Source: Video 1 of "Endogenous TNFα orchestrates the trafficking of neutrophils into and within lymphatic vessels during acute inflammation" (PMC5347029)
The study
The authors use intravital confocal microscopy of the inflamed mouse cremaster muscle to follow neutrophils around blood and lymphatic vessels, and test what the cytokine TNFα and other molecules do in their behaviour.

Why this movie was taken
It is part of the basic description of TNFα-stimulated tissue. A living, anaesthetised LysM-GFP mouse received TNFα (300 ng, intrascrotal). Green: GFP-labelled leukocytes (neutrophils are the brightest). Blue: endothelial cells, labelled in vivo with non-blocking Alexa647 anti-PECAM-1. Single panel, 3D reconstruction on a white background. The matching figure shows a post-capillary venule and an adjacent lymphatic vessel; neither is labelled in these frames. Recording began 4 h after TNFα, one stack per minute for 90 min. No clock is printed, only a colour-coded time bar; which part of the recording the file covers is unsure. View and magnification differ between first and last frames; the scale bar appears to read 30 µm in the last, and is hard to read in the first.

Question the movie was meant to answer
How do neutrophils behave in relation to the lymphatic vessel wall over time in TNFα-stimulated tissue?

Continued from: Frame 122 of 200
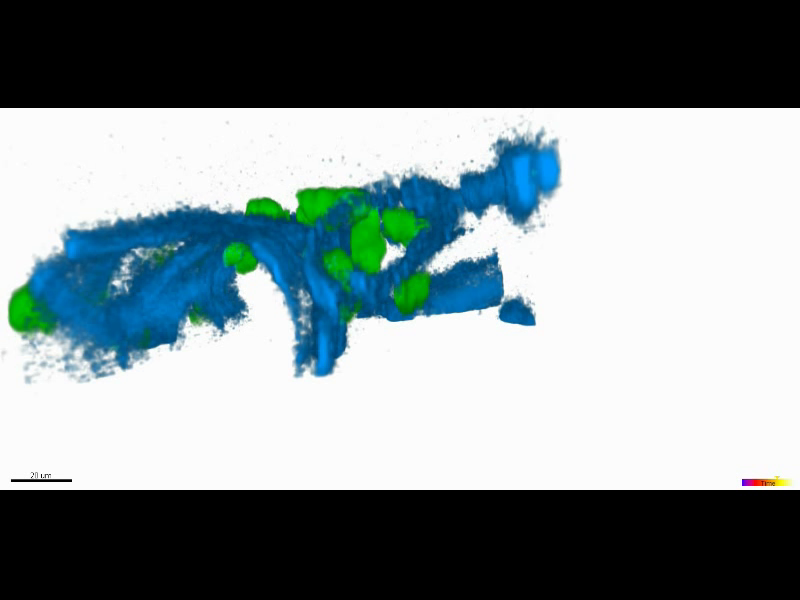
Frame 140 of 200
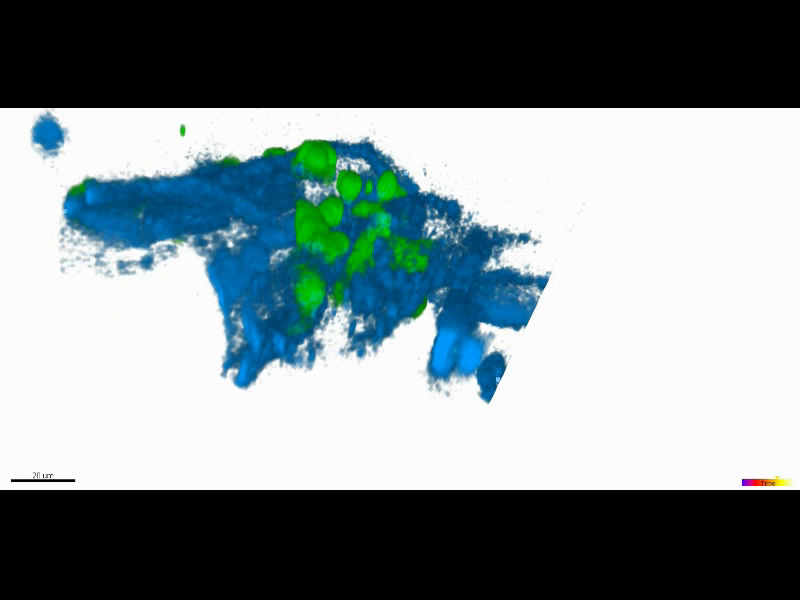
The neutrophils do not visibly migrate here: the time marker holds while the reconstruction rocks and then swings to another side. The two-lobed signal beneath the arch disappears only as endothelium turns in front of it, so it has not left or crossed.

The new side exposes a dense group of neutrophils where the endothelial sheets come together, spread through much of the tissue depth rather than in one layer on a wall. Some are smooth, rounded and unveiled, mostly about 8–10 µm across, so they are probably on the open, interstitial or cut side. Beside them, others are irregular and interspersed with PECAM-1, as expected of cells embedded in or lying behind endothelium. One small patch combines strong GFP and PECAM-1, fitting close endothelial contact, though overlap along the line of sight or PECAM-1 on the neutrophil itself could also produce it.

The vessel away from this group carries few cells, supporting a local hotspot, perhaps of chemokine or adhesion. No closed lumen is visible around the deeper cells.

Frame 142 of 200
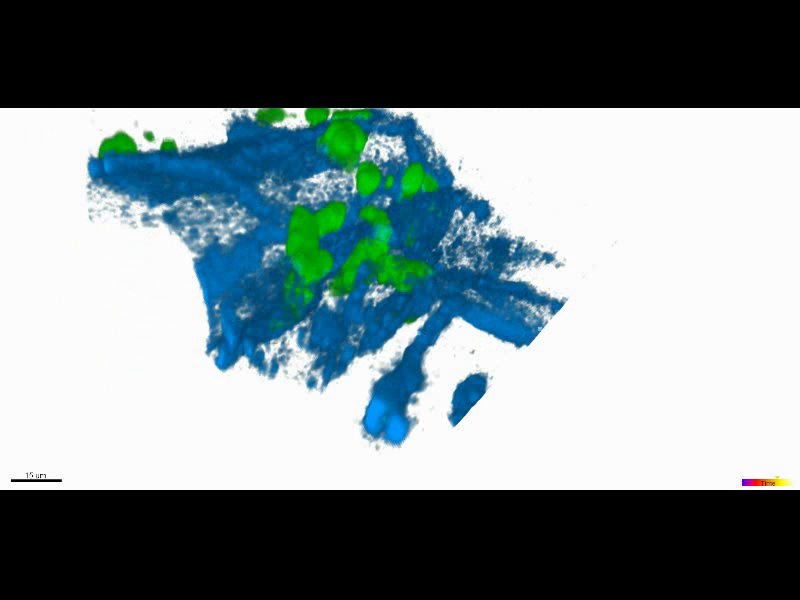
The neutrophils do not visibly migrate here: the time marker holds, and the same cells keep their neighbours while the reconstruction tilts and slightly enlarges.

The tilt does test two earlier readings. The small patch of combined GFP and PECAM-1 stays on the same irregular neutrophil, which favours close contact with endothelium, or PECAM-1 on the cell itself, over chance overlap. The deeper rounded neutrophil below the unveiled group is now broken up by PECAM-1 specks, so endothelium lies in front of it from this side, whereas the lobed group above stays smooth and exposed. Other neutrophils bulge from the outer face of the endothelium and are probably interstitial. Cells thus still occupy several positions around the wall, but no closed lumen confirms which are inside.

A narrow PECAM-1-positive stalk now appears to meet one endothelial strip. It is probably a capillary; if it opens there, that strip is blood vessel, but an open connection is not visible.

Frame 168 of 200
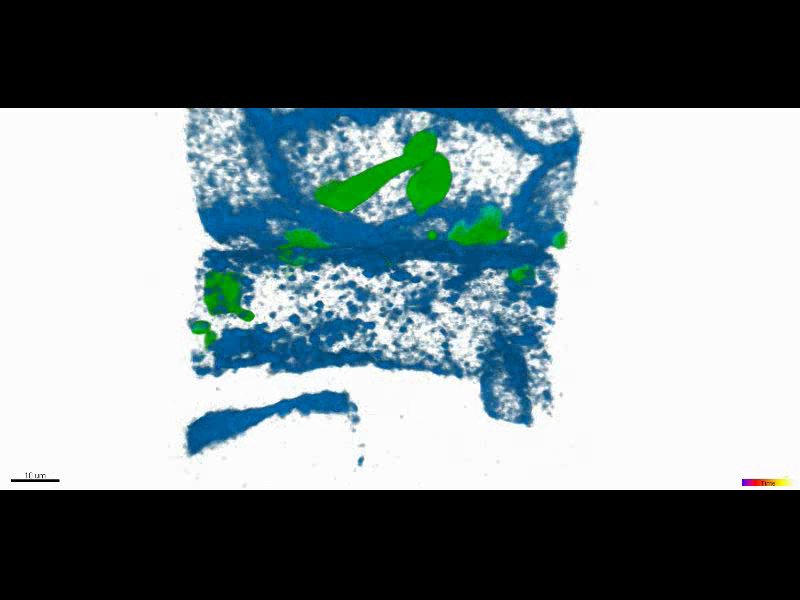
Neutrophils are moving again, and those in the speckled, probably lymphatic, vessel crawl in both directions. The tailed cell draws its tip clear of the border, so its passage looks finished, yet its rear stays anchored: the strong GFP–PECAM-1 patch keeps within about 2 µm of one place for some nine minutes while a long, thin strand reaches from there to a body by the far wall. The strand then gives way to one rounded body and the patch is lost, as if a stretched cell had finally released its rear, although a second cell may instead have crossed the cut edge. The patch's fixed position fits a rear held at an endothelial contact and supports the straddling interpretation; whether the PECAM-1 belongs to the neutrophil or the vessel is not shown.

Two bodies then move progressively away from the waist and the middle of the vessel empties, whereas another veiled cell had earlier crawled the opposite way, to the waist, and disappeared there. PECAM-1 specks cover these changing bodies. Opposite directions fit adhesive crawling inside or behind the wall, not transport by a single lymph stream.

The lobed cluster slides fully onto the vessel, still unveiled, then merges with the tailed cell. A veiled oval cell beside them soon reaches the cut edge, possibly another entry, but its origin cannot be traced. Across the border, a patch-bearing group stays nearly in place while smooth, unveiled cells stretch and round up.

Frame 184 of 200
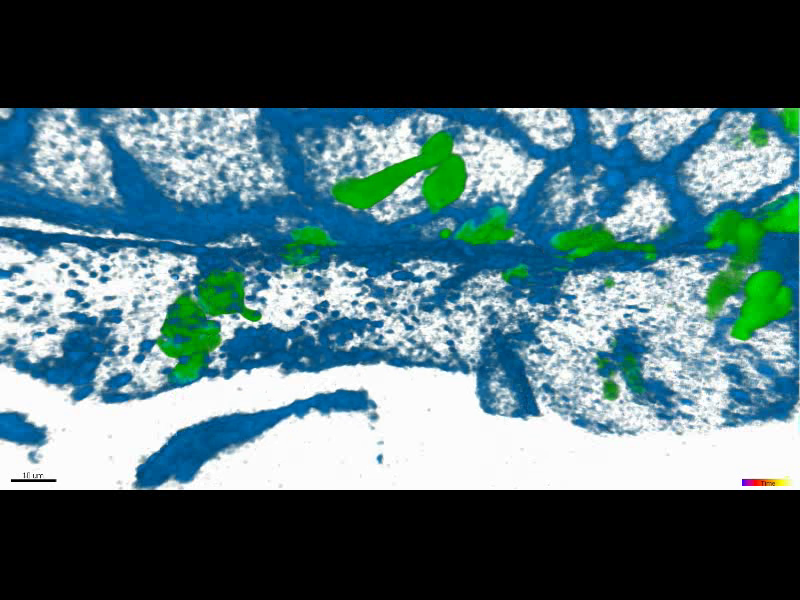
The neutrophils do not visibly migrate here: the time marker holds and cells keep their shapes, while the surrounding tissue returns as the crop is lifted. This shows where the spreading has led. On the speckled, probably lymphatic, vessel, the GFP fragments at the former cut edge belong to a second, larger neutrophil, touching the short-tailed one and reaching toward the far wall. PECAM-1 specks cover both, as expected for cells inside or behind the endothelium. They lie roughly 60 µm from the narrow waist, with almost empty vessel between, and about 40 µm beyond the site where the tailed cell crossed the border, so crawling has probably carried them well along the wall.

The crowded end still holds many neutrophils, so the hotspot has not been exhausted. Large, smooth, unveiled cells overlie the speckled vessel there and are probably interstitial, whereas a faint, broken signal beyond the waist looks deeper. At the waist the paired bands again look like the two walls of a capillary lying across the vessel, so the widening beyond it is weak evidence for a lymphatic valve and sinus.

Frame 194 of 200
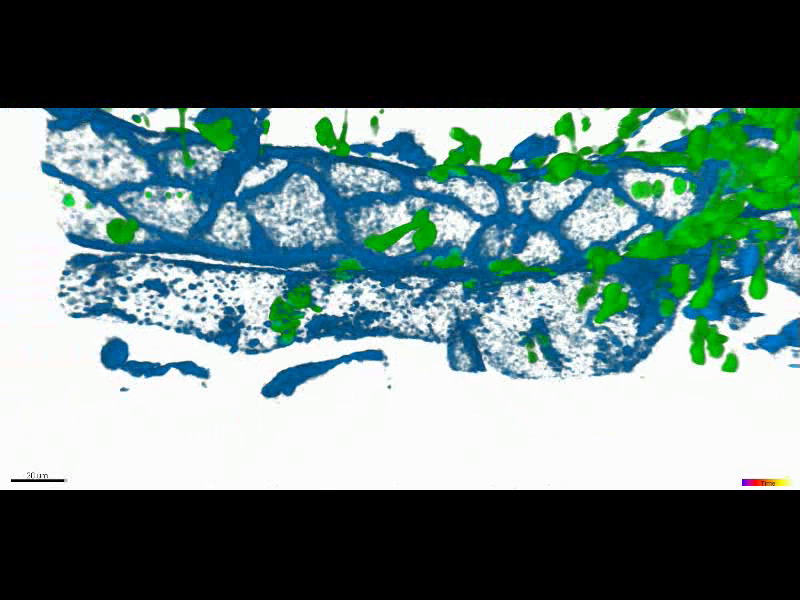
The neutrophils do not visibly migrate here: the time marker holds and cells keep their neighbours while the view pulls back to show the final arrangement. Most remain crowded around the far end and outer edge of the strongly junctioned vessel. The speckled vessel holds only a few PECAM-1-veiled cells, so any entry involved a small fraction of the recruited population.

The wider view favours my original vessel assignment. Inside the strongly junctioned vessel, small rounded GFP signals lie in evenly spaced rows along its axis. These are probably single neutrophils rolling or carried by blood, caught at successive positions as the stack was scanned, though fixed fragments could look similar. The speckled vessel's outer margin curves inward at the crowded end, as in a blind-ended initial lymphatic, but it may continue deeper or behind the neutrophils.

Pear-shaped, tailed cells beyond that end are unveiled and probably interstitial, so the hotspot includes tissue outside both walls.

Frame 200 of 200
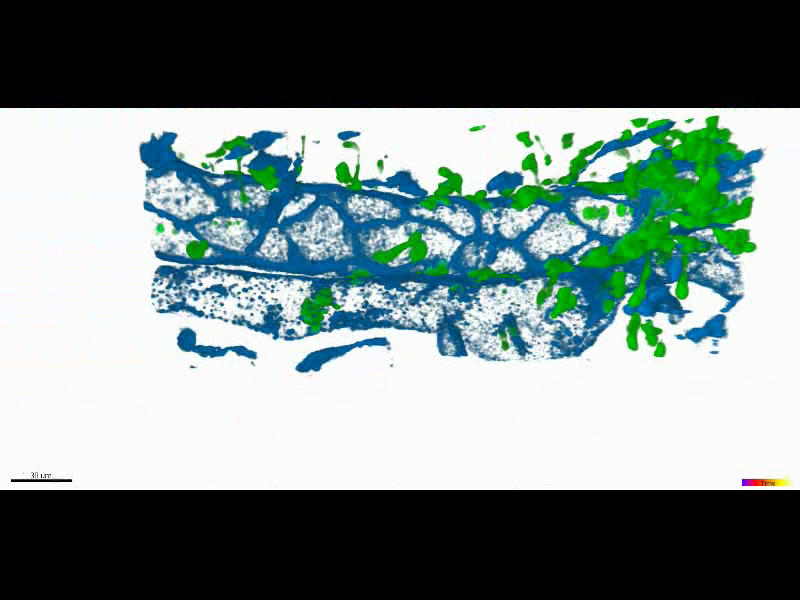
The neutrophils do not visibly migrate here: the time marker holds and every cell keeps its shape and neighbours while the view pulls back to the whole volume, so this is the final arrangement. The dense group at the crowded end runs to the edge of the imaged tissue and may continue beyond it, so its true centre could lie outside the view. PECAM-1-positive endothelium reappears past the inward-curving end of the speckled, probably lymphatic, vessel, across a gap. It may be the neighbouring venule or a branch, so a blind end remains possible but unproven.

The smallest GFP signals in rows within the strongly junctioned vessel are only about 2–3 µm across, too small for whole neutrophils; this fits brief scan captures of moving cells, or fragments.

Overall, the movie supports at least one neutrophil probably entering the lymphatic and a few crawling along it, while most remain outside. The entry site lay roughly 100 µm from the dense end, beside a much smaller cluster at the shared border, so entry did not simply follow the densest accumulation. No complete crossing into a closed lumen was seen.

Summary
In TNFα-inflamed muscle, venules deliver neutrophils and nearby lymphatics can take some up. No clock is printed. Recording began 4 h after TNFα; if the time bar spans 90 min, frame 34 is about 45 min in, frame 76 about 1 h (roughly 5 h after TNFα), and the file ends about 80 min in. At the start (frames 2–14), neutrophils already crowded one end and the edges of the strongly junctioned vessel, probably the venule, while the speckled vessel, probably the lymphatic, was almost empty. Through frames 20–34, at about five minutes per step, cells crawled and gathered at the shared border and on the speckled vessel. In frames 50–88, at about one minute per step, one neutrophil passed across the border, its front taking on PECAM-1 before its rear, and drew in its long tail. Time was then held to about frame 150 while the view turned. By frame 168 the tail had detached and cells had crawled along the speckled vessel, ending roughly 60 µm from the waist (frames 184–200), where a capillary probably crosses it. Most neutrophils stayed outside, at the crowded end.

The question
The movie answers partly. In TNFα-stimulated tissue, a few neutrophils approach the probable lymphatic, at least one appears to enter through its wall at the shared border, and several crawl along it. Frames 66–88 best support entry, with the body veiled by PECAM-1 and the tail still unveiled. Frames 54–70 and 152–168 support crawling, at about 5 µm/min for one cell, and in both directions along the vessel, which does not fit being swept along by lymph. In other work, leukocytes likewise crawl actively inside lymphatic capillaries, where flow is slow [PMC8161367]. Three gaps remain: the vessels are unlabelled, so their identity is inferred; no closed lumen surrounds the cells, so they could lie behind the wall; and without a TNFα-free or blocked condition, the cause cannot be judged.

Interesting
A strong GFP–PECAM-1 patch sat where the entering cell's unveiled tail met its veiled body (frames 78–88). From frame 150 to 160, about nine minutes, it stayed within roughly 2 µm while a long strand reached across the vessel, and it was gone by frame 164. It may mark the endothelial passage itself or a rear anchored there. Human neutrophils also cluster their own PECAM-1 during endothelial crossing [PMC7888707]. Confidence is moderate that the site is fixed, low on whose PECAM-1 it is. Chimaeras lacking PECAM-1 on leukocytes or endothelium would separate these.

Entry occurred roughly 100 µm from the densest accumulation, beside a small cluster at the border. This could reflect a permissive junction or local chemokine: dendritic cells prefer multicellular junctions of lymphatic endothelium, where CCL21 is released [PMC11294460]. Confidence is low, with one clear crossing. Mapping many entry sites with LYVE-1, VE-cadherin, collagen IV and chemokine staining would test it.

Neutrophils remained concentrated at one end from start to finish (frames 14 and 200). This could reflect local adhesion molecules, chemokine or neutrophil-to-neutrophil signalling. Confidence is high for the clustering within this volume, low for the cause, and the cluster reaches the image edge. A wider field, chemokine and ICAM-1 staining, and LTB4-receptor blockade would help.

